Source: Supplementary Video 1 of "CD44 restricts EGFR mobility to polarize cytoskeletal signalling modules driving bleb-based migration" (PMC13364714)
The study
The authors squeeze A375M2 human metastatic melanoma cells to a height of 3 µm between two surfaces coated with non-adhesive PLL-g-PEG, film them live, and ask how cells that move using blebs (pressure-driven bulges of the cell surface) set up and keep a front and a rear.

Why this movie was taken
It is part of the basic description of how these cells look and behave under confinement, with no drug or knockdown described. It is phase-contrast imaging with no fluorescent marker, so grey levels do not report any molecule. Four panels show four example fields, each labelled with the class the authors assigned from bleb shape, number and lifetime: Small (top left), Multiple (top right), Dynamic (bottom left) and Leader (bottom right). The printed clock runs from 0 to 50 min; the methods give one image per minute. The last frames of the file may be repeats. Scale bar 25 µm.

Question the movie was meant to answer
What shapes of bleb do confined cells make, how does each change over time, and does the cell change position?

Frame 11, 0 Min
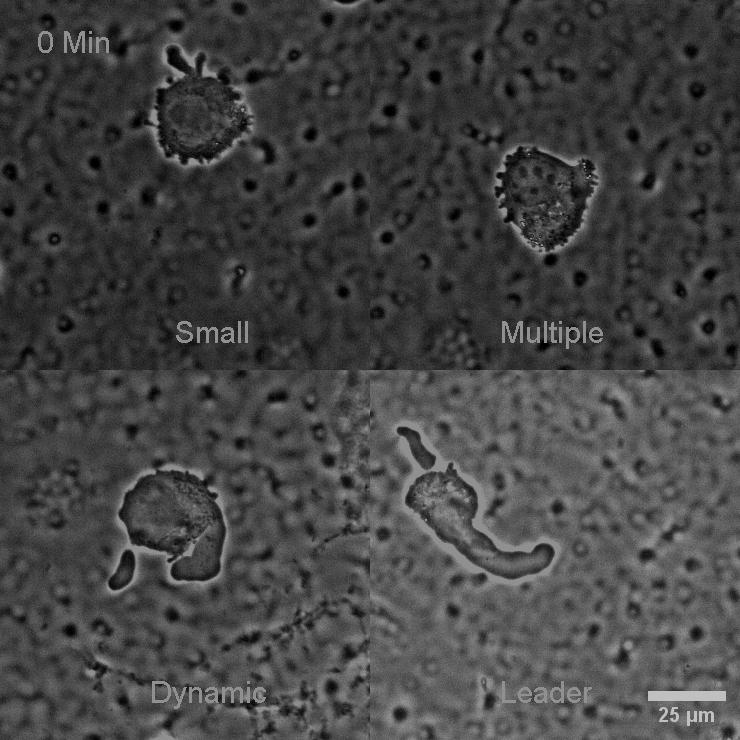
These melanoma cells are flattened to 3 µm between surfaces they cannot grip, so any movement has to come from pressure and cortical flow rather than adhesion. In confined cells generally, myosin II contracts the actin cortex under the membrane and pressurises the cytoplasm. Where the membrane detaches or the cortex tears, cytosol pushes out a bleb; a new cortex then assembles beneath its membrane and usually pulls it back. If one bleb persists while its cortex flows rearward, it can act as a front, with friction against the walls driving the cell forward. The movie tests which bleb shapes form, how long they last and whether the cell travels.

At time zero the cells already differ. The Small and Multiple cells are edged with short blebs around most of their perimeter, so neither has a dominant front, although the Small cell also has longer protrusions on one side. The Dynamic cell has a broad, smooth bleb curving round its body. The Leader cell has put much of its volume into one long, smooth bleb, leaving the granular, organelle-rich body behind it, a clear front–rear asymmetry. The separate-looking pieces beside these last two cells may be blebs on thin necks or shed fragments. One frame cannot show lifetime or migration.

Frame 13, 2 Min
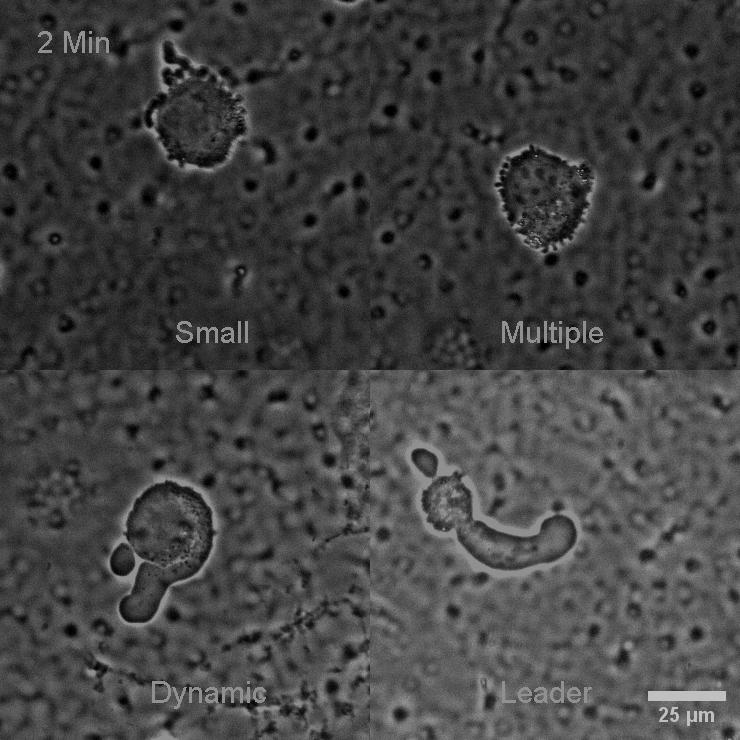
The Leader cell is moving its contents into the established bleb, probably including its nucleus. Over two minutes the bleb thickens and its tip advances roughly 8 µm, while the granular body shrinks to little more than half its area and a constriction forms between them. Within the first minute dark inclusions pass from near the bleb base into mid-bleb, in a pale zone free of granules; they resemble the nucleoli in the pale centres of the Small and Multiple bodies. Contraction at the rear probably drives cytoplasm and nucleus forward before the neck tightens. The body's outer edge also moves toward the bleb, an early sign of travel and not just extension.

The Dynamic cell keeps a large bleb but redirects it. The bleb first creeps around the body, then swings outward, while the body rounds and shifts little. Cortex probably reassembles and contracts on one side of the bleb as its weaker side expands.

In both cells the satellite piece shortens, rounds and moves closer to the body, favouring a thin tether over a free fragment, though none is resolved.

The Small and Multiple cells remodel their short blebs within a minute without moving appreciably, as expected when pressure is released all around the edge.

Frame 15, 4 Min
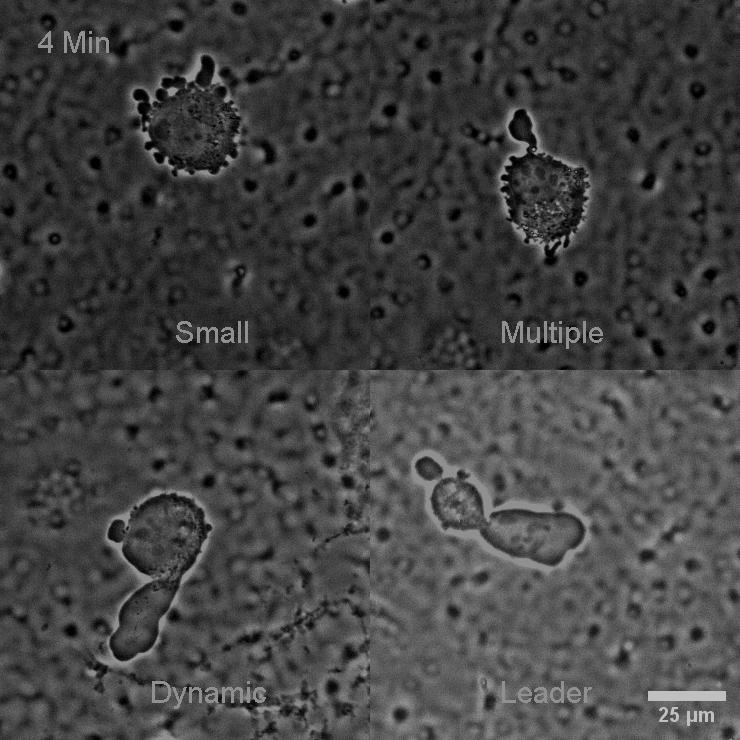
The Leader and Dynamic cells keep one large bleb and narrow its base, while the other two make and withdraw blebs locally. The Leader bleb straightens and broadens, but its tip gains only about 3 µm, slower than before; its front becomes lobed, suggesting uneven cortex renewal there. The granular body follows by a similar distance with the satellite trailing, so the whole cell is translocating, consistent with rearward cortical flow pushing against the walls.

The Dynamic bleb grows faster, about 12 µm at its tip, and a waist forms where it leaves the body, probably a contractile cortical ring. The body now shifts a few micrometres toward it. Its satellite shrinks against the body, as a retracting bleb would, strengthening the tether reading.

The Multiple cell pushes out a narrow-necked bleb that swells within a minute, so its pressure release is no longer evenly spread. The Small cell extends a beaded protrusion, then withdraws it into rounded blebs within a minute. Neither gains a stable front, yet the Small body, nucleus-like centre included, shifts about 3 µm, so edge-wide blebbing does not always hold a cell in place.

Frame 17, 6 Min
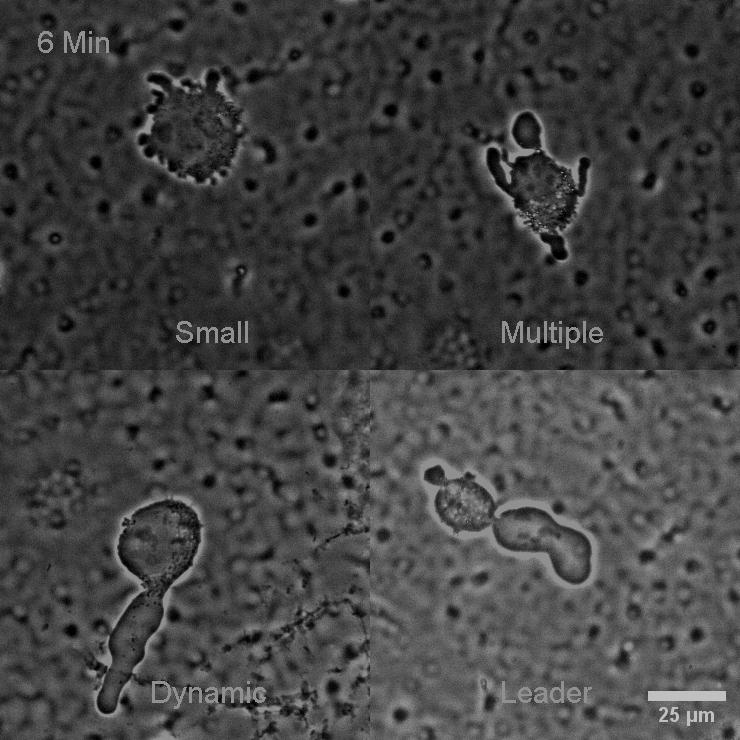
The confined cells now differ in how they spend pressure. The Multiple cell switches from edge-wide blebbing to four larger blebs: one flank bleb appears by 5 min and another on the opposite flank by 6, while the opposite end gathers short blebs into a thicker one. The body shrinks as they fill, so they probably share its cytoplasm; with opposed outlets, it gains little displacement.

The Dynamic bleb speeds up, gaining about 7 and then 12 µm as a narrow new tip bursts from its front. The waists along it suggest successive expansions through weak cortex. The body tapers into the neck but shifts only about 2 µm. Its satellite is gone within a minute, as expected for a retracted bleb.

The Leader bleb bends sharply as its front turns aside, probably because cortex weakens there. The body follows by about 3 µm and enlarges slightly, so transfer into the bleb is not one-way.

The Small cell still recycles short blebs.

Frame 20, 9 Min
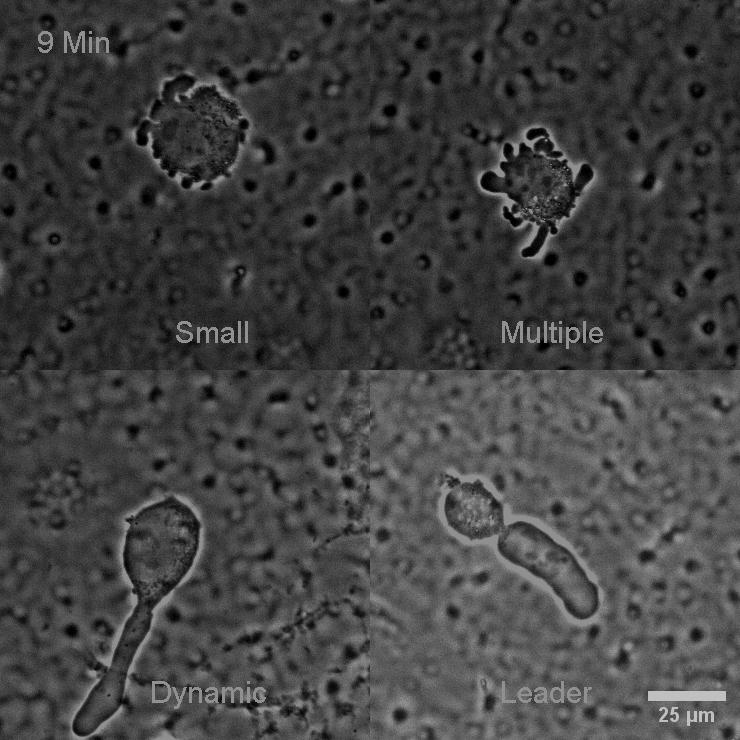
The Leader cell keeps its polarity while correcting its course: the bleb unbends into one axis with the body as its tip advances about 11 µm in three minutes. The body and neck follow by only 3–4 µm, so the cell translocates while its front stretches ahead. The trailing satellite dwindles to a granular remnant against the body, consistent with rear retraction. The dark inclusions stay mid-bleb in a pale zone behind a clear tip, as nucleoli in a nucleus would, so the nucleus probably rides in the front. That would be unusual, because the large blebs of confined A375 cells generally exclude it (PMC4522647).

The Dynamic bleb gains about 10 µm, slower than its earlier burst. Its proximal part thins while the tip swells, so cortical contraction there probably squeezes cytoplasm forward. The body draws into the neck, but its rear barely moves: this is elongation, not yet migration.

The Multiple cell withdraws its end bleb over about three minutes as short blebs replace it, and sends a new one from the opposite end, so competing outlets again cancel. The Small cell briefly forms a thicker bleb; its body has drifted about 7 µm since time zero but moves only about 1 µm in this interval.

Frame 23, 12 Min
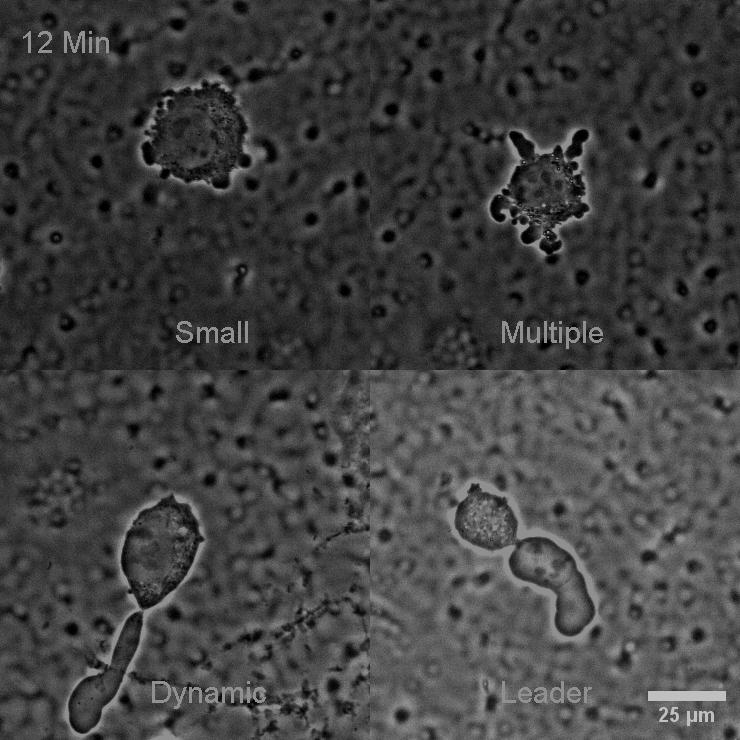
The Leader cell keeps travelling although its front has stopped extending steadily. The tip bends aside by 10 min, bulges the opposite way by 11 and swings back by 12. Cortical weak spots probably shift across the front while contraction shortens the bleb and widens its proximal lobe. The body and neck still advance about 5–6 µm, so rear movement and tip extension need not match at each moment. The dark inclusions stay in that lobe, where they could be nucleoli. A faint granular residue stays put as the body leaves, suggesting that part of the satellite was shed rather than retracted, as I had favoured.

The Dynamic cell stalls: its neck pinches almost to a point, and the bleb bends and swells distally without gaining length. Local cortical contraction probably restricts further filling.

The Multiple cell withdraws its end bleb in steps and opens two outlets opposite, one replacing a flank bleb that rounds up and disappears. The Small cell resorbs its thicker bleb into short ones. Neither gains a lasting front.

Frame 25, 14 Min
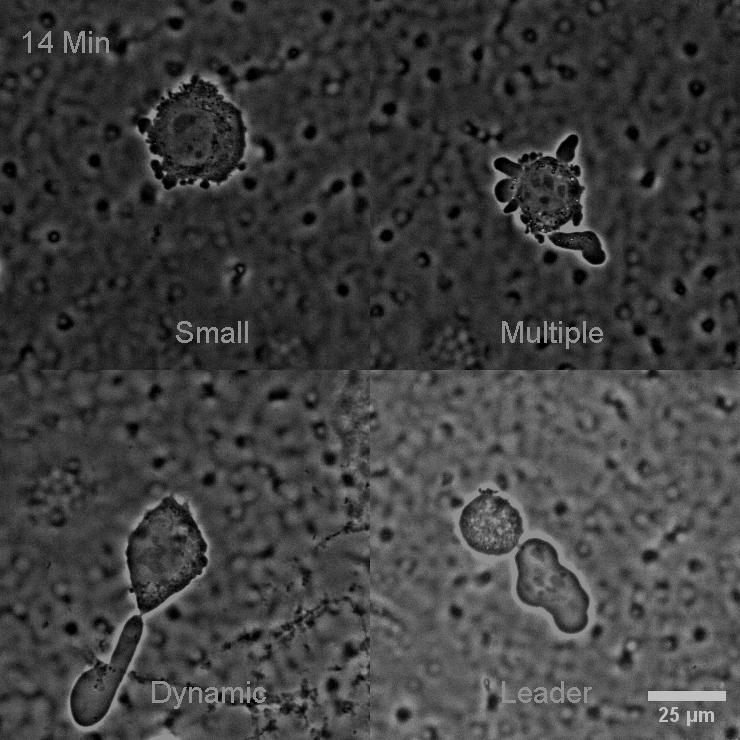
The Multiple cell concentrates its pressure release at one end: within a minute a narrow bleb roughly 18 µm long bursts sideways from the cluster of short blebs there, then thickens and turns at its tip. A local cortical break probably let cytosol escape quickly, and uneven cortex repair then redirected the tip. The body rounds, but its contents shift only 1–2 µm toward that end and blebs persist on the other sides, so this is not yet a stable front.

The Leader bleb briefly spreads at its tip, then shortens and broadens with no net advance. The body and neck still creep forward about 2 µm, so the cell compacts along its axis, probably because contraction in the bleb outpaces front expansion.

The Dynamic bleb straightens and its tip retreats 2–3 µm. Its neck stays pinched while small blebs appear on the body's flank, perhaps because pressure finds other outlets when that neck restricts flow. The Small cell again only turns over short blebs.

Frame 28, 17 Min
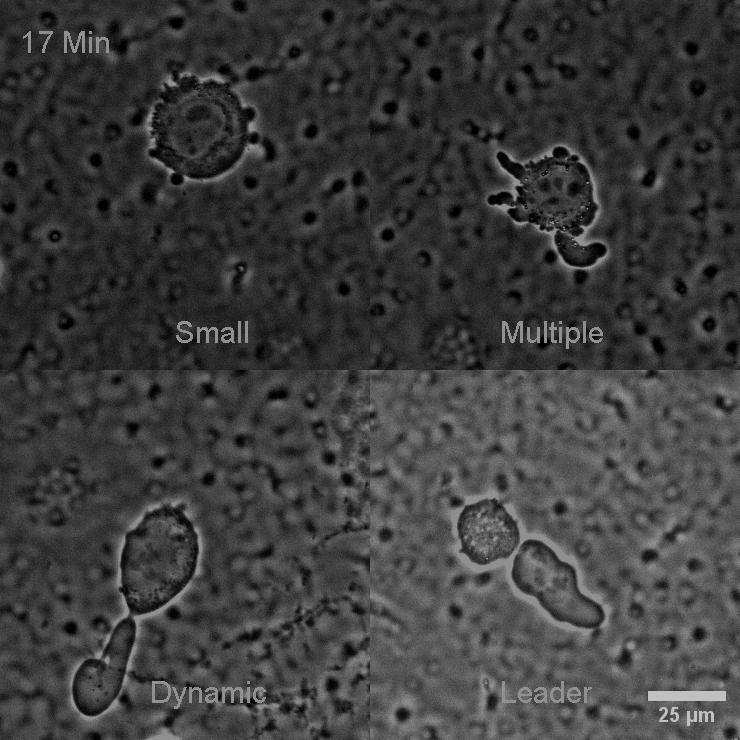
The Leader cell turns its front while its forward travel pauses. At 16 min the tip spreads into two lobes; by 17 min one has withdrawn and the other has grown about 6 µm to the side. Cortex probably re-forms across one lobe as the other fills. The body closes up by 2–3 µm but the base of the bleb stays put, so the rear catches up without the cell advancing.

The Multiple cell keeps its long end bleb, which swings between hooked and straight each minute, as uneven cortical contraction would bend it. One flank fills into a broad, smooth bulge 4–5 µm deep, as blebs on the opposite flank become thin and beaded. This hints at polarity, and the inclusions inside follow the bulge, but by only about 2 µm.

The Dynamic bleb shortens by 3–4 µm and folds, its distal lobe rounding. The body's flank smooths although the neck remains pinched, weakening my idea of alternative pressure outlets. The Small cell loses blebs along one arc but its body shifts only about 2 µm.

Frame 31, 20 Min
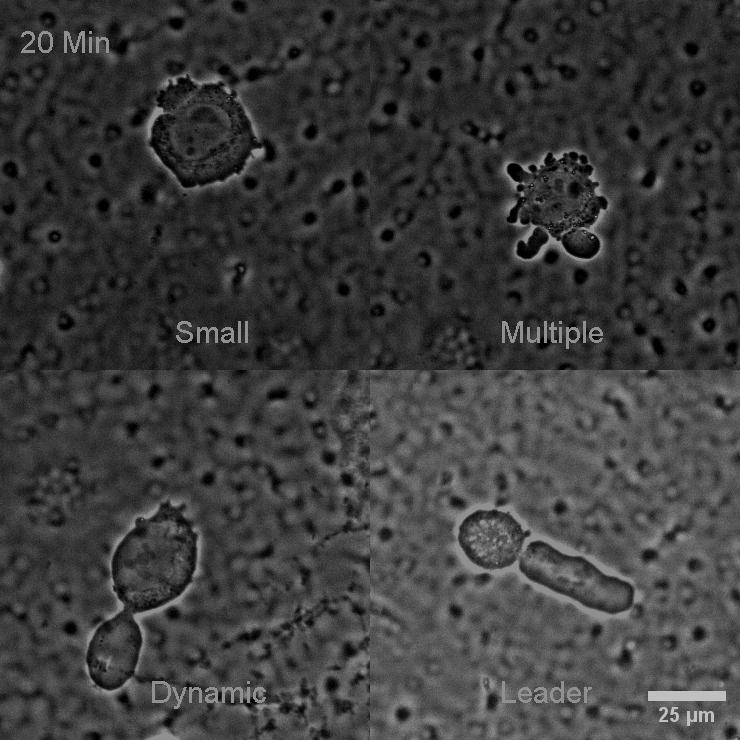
The Leader cell resumes extending its front before its rear follows. Its tip advances about 8 µm in one minute and 3 µm in the next, then stops. The bleb straightens into a more even cylinder as its proximal lobe narrows and its tip broadens, so proximal cortical contraction is probably pushing cytoplasm forward. The body follows by only 2–3 µm and the bleb base by less, so this is mainly elongation, the reverse of the earlier catch-up phase.

The Dynamic cell pulls its bleb in: the folded lobes merge into one oval and the tip retreats about 8 µm. The body widens by roughly 3 µm and the neck opens slightly, so some cytoplasm may be flowing back.

The Multiple cell loses its hinted polarity. Its end bleb shrinks to a rounded knob while a neighbouring bleb shoots out, then shortens within a minute, and short blebs return to the smooth flank.

The Small cell gathers its short blebs into a notched cluster as its opposite edge smooths and bulges about 3 µm, an asymmetry without clear travel.

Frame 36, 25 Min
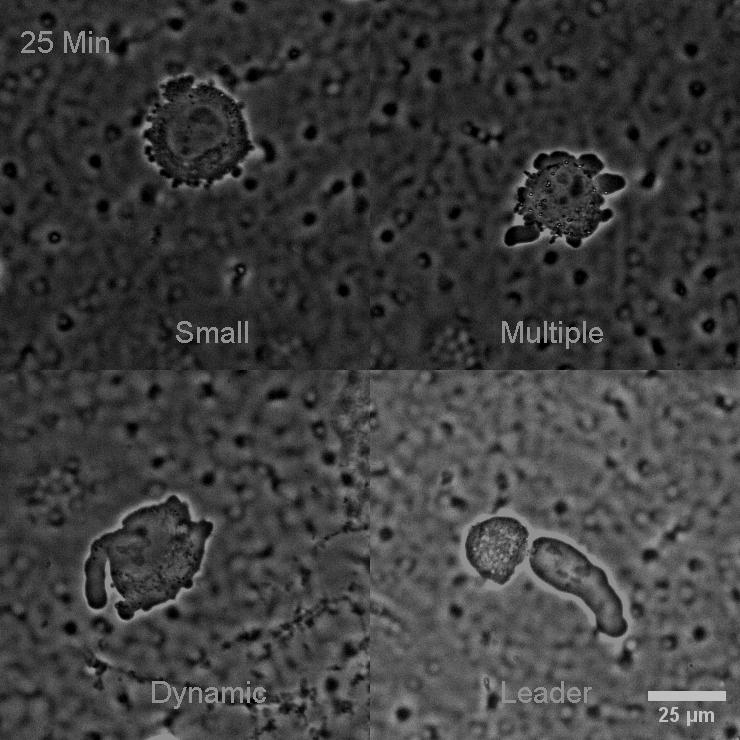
The Dynamic cell gives up its front and then opens another. Its bleb, about 25 µm long at 20 min, shrinks steadily to a small knob by 24, while the body broadens by a few micrometres, as expected if re-formed cortex contracts and returns cytoplasm through the neck. Smaller blebs meanwhile appear on the far flank. Then, within one minute, a bleb over 20 µm long bursts from the near flank and curls round the body, probably through a fresh cortical weak spot. The body ends within 2–3 µm of its place at 20 min. It therefore keeps most of the roughly 10 µm it had gained, in small steps, since time zero, even though the front that led it is gone.

The Leader cell keeps its front: the bleb persists and bends sideways, mostly in the last two minutes, as base and body advance about 3–4 µm. Its neck is no longer resolved, but the body still follows.

The Multiple cell briefly stretches between opposed blebs that slow its turnover but give no net travel. The Small cell loses its asymmetry as short blebs return to the smooth edge.

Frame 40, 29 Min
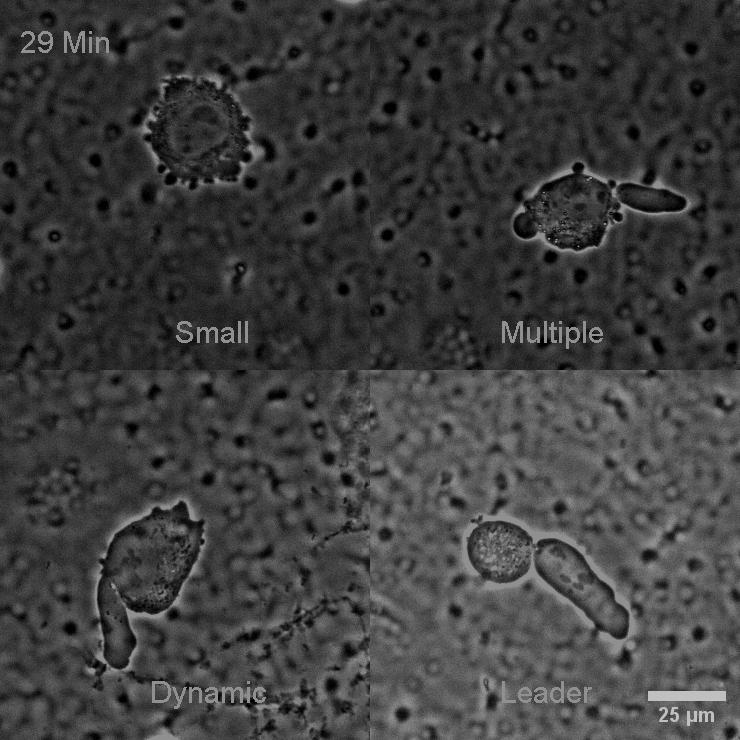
The Multiple cell now puts nearly all its pressure release through one main outlet. Its bleb shoots out about 17 µm in the first minute, kinks sharply by 27 min, then straightens and holds at over 20 µm behind a very narrow neck. Most edge blebs disappear in that first minute, probably because outflow into the big bleb lowers pressure elsewhere. The opposite bleb rounds up and persists. The body shifts about 4–5 µm as it reshapes, one of its larger moves so far, but this front has yet to drive sustained travel.

The Dynamic bleb uncurls from the flank and extends outward by about 12 and then 8 µm before stalling. The body smooths and tapers toward it but keeps a jagged far edge near its old place: another reorientation without migration.

The Leader cell pauses: its bleb straightens with almost no tip advance, while the body rounds and closes the gap by 1–2 µm. The two again meet at a thin neck, supporting continued connection. The Small cell only recycles short blebs.

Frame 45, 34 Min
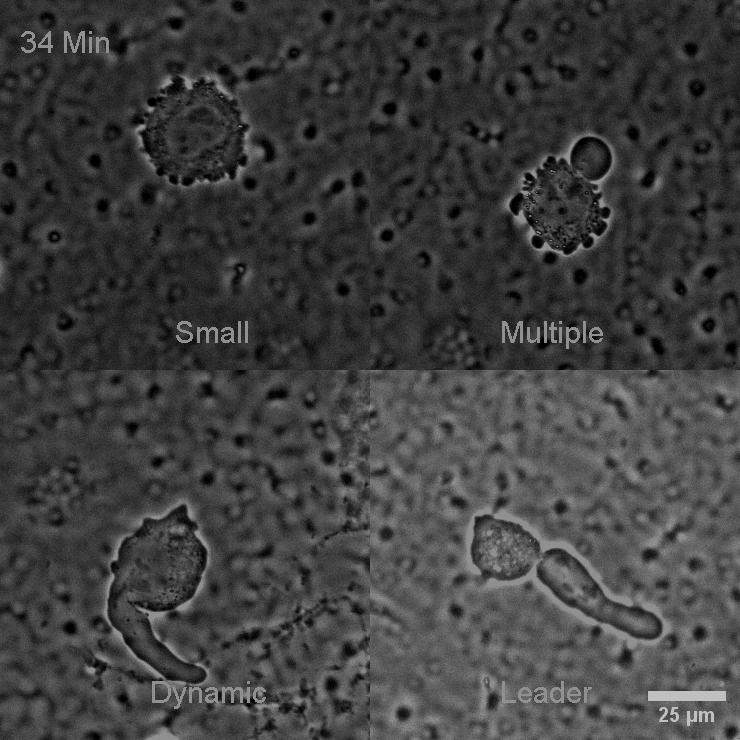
The Multiple cell loses its main outlet and goes back to edge-wide blebbing. Its long bleb hooks at 30 min, then shortens and thickens while pivoting about the body, until by 34 min it is a sphere roughly 13 µm across. Re-formed cortex has probably contracted it into this compact shape. As it shortens, the opposite bleb disappears and short blebs return all around the edge, which fits my idea that outflow into the big bleb had relieved pressure elsewhere. The body drifts back 2–3 µm, so that front gave no lasting travel.

The Dynamic cell redirects its existing bleb. The tip turns sharply, advances about 11 µm between 30 and 31 min, then slows to 5–7 µm per minute, probably through a new cortical weak spot. The body's jagged rear barely moves: extension again without migration.

The Leader tip creeps at first, then a narrower, bent lobe gains 4–5 µm in each of the last two minutes. The body tapers into the neck but follows only 1–2 µm, another extension phase with the rear lagging.

The Small cell only recycles short blebs.

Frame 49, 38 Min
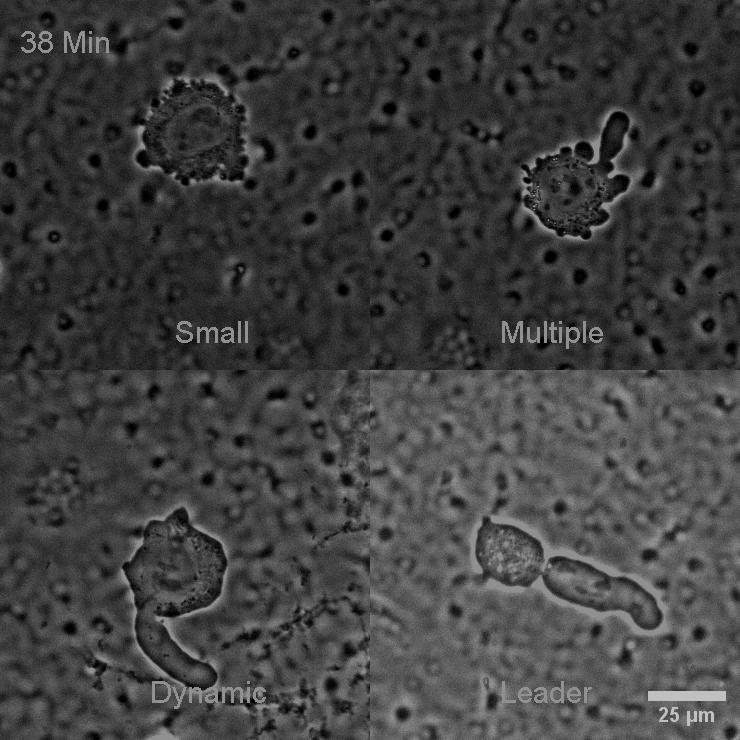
The Multiple cell empties its old outlet and finds new ones. Its spherical bleb barely changes until 36 min, then shrinks from about 12 to 10 µm across by 37, while a flank bulges and a lobe fills at the opposite end; cytoplasm returning from the sphere may feed them. Within the next minute that lobe withdraws, and a narrow bleb roughly 18 µm long replaces the sphere, with a shorter one beside it. One-minute sampling cannot tell whether the sphere's cortex broke or a new bleb formed. The body drifts about 4–5 µm toward this end, largely recovering the ground lost earlier.

The Dynamic bleb persists but shortens and thickens as its root slides several micrometres around the body. The body broadens and becomes angular, and although its jagged corner stays put, its nucleus-like contents move about 4–5 µm sideways, the way the bleb tip had turned. This is therefore partly a real shift and not just reshaping.

The Leader tip thickens, then kinks without advancing; body and neck creep forward 2–3 µm, another slight compaction. The Small cell only recycles short blebs.

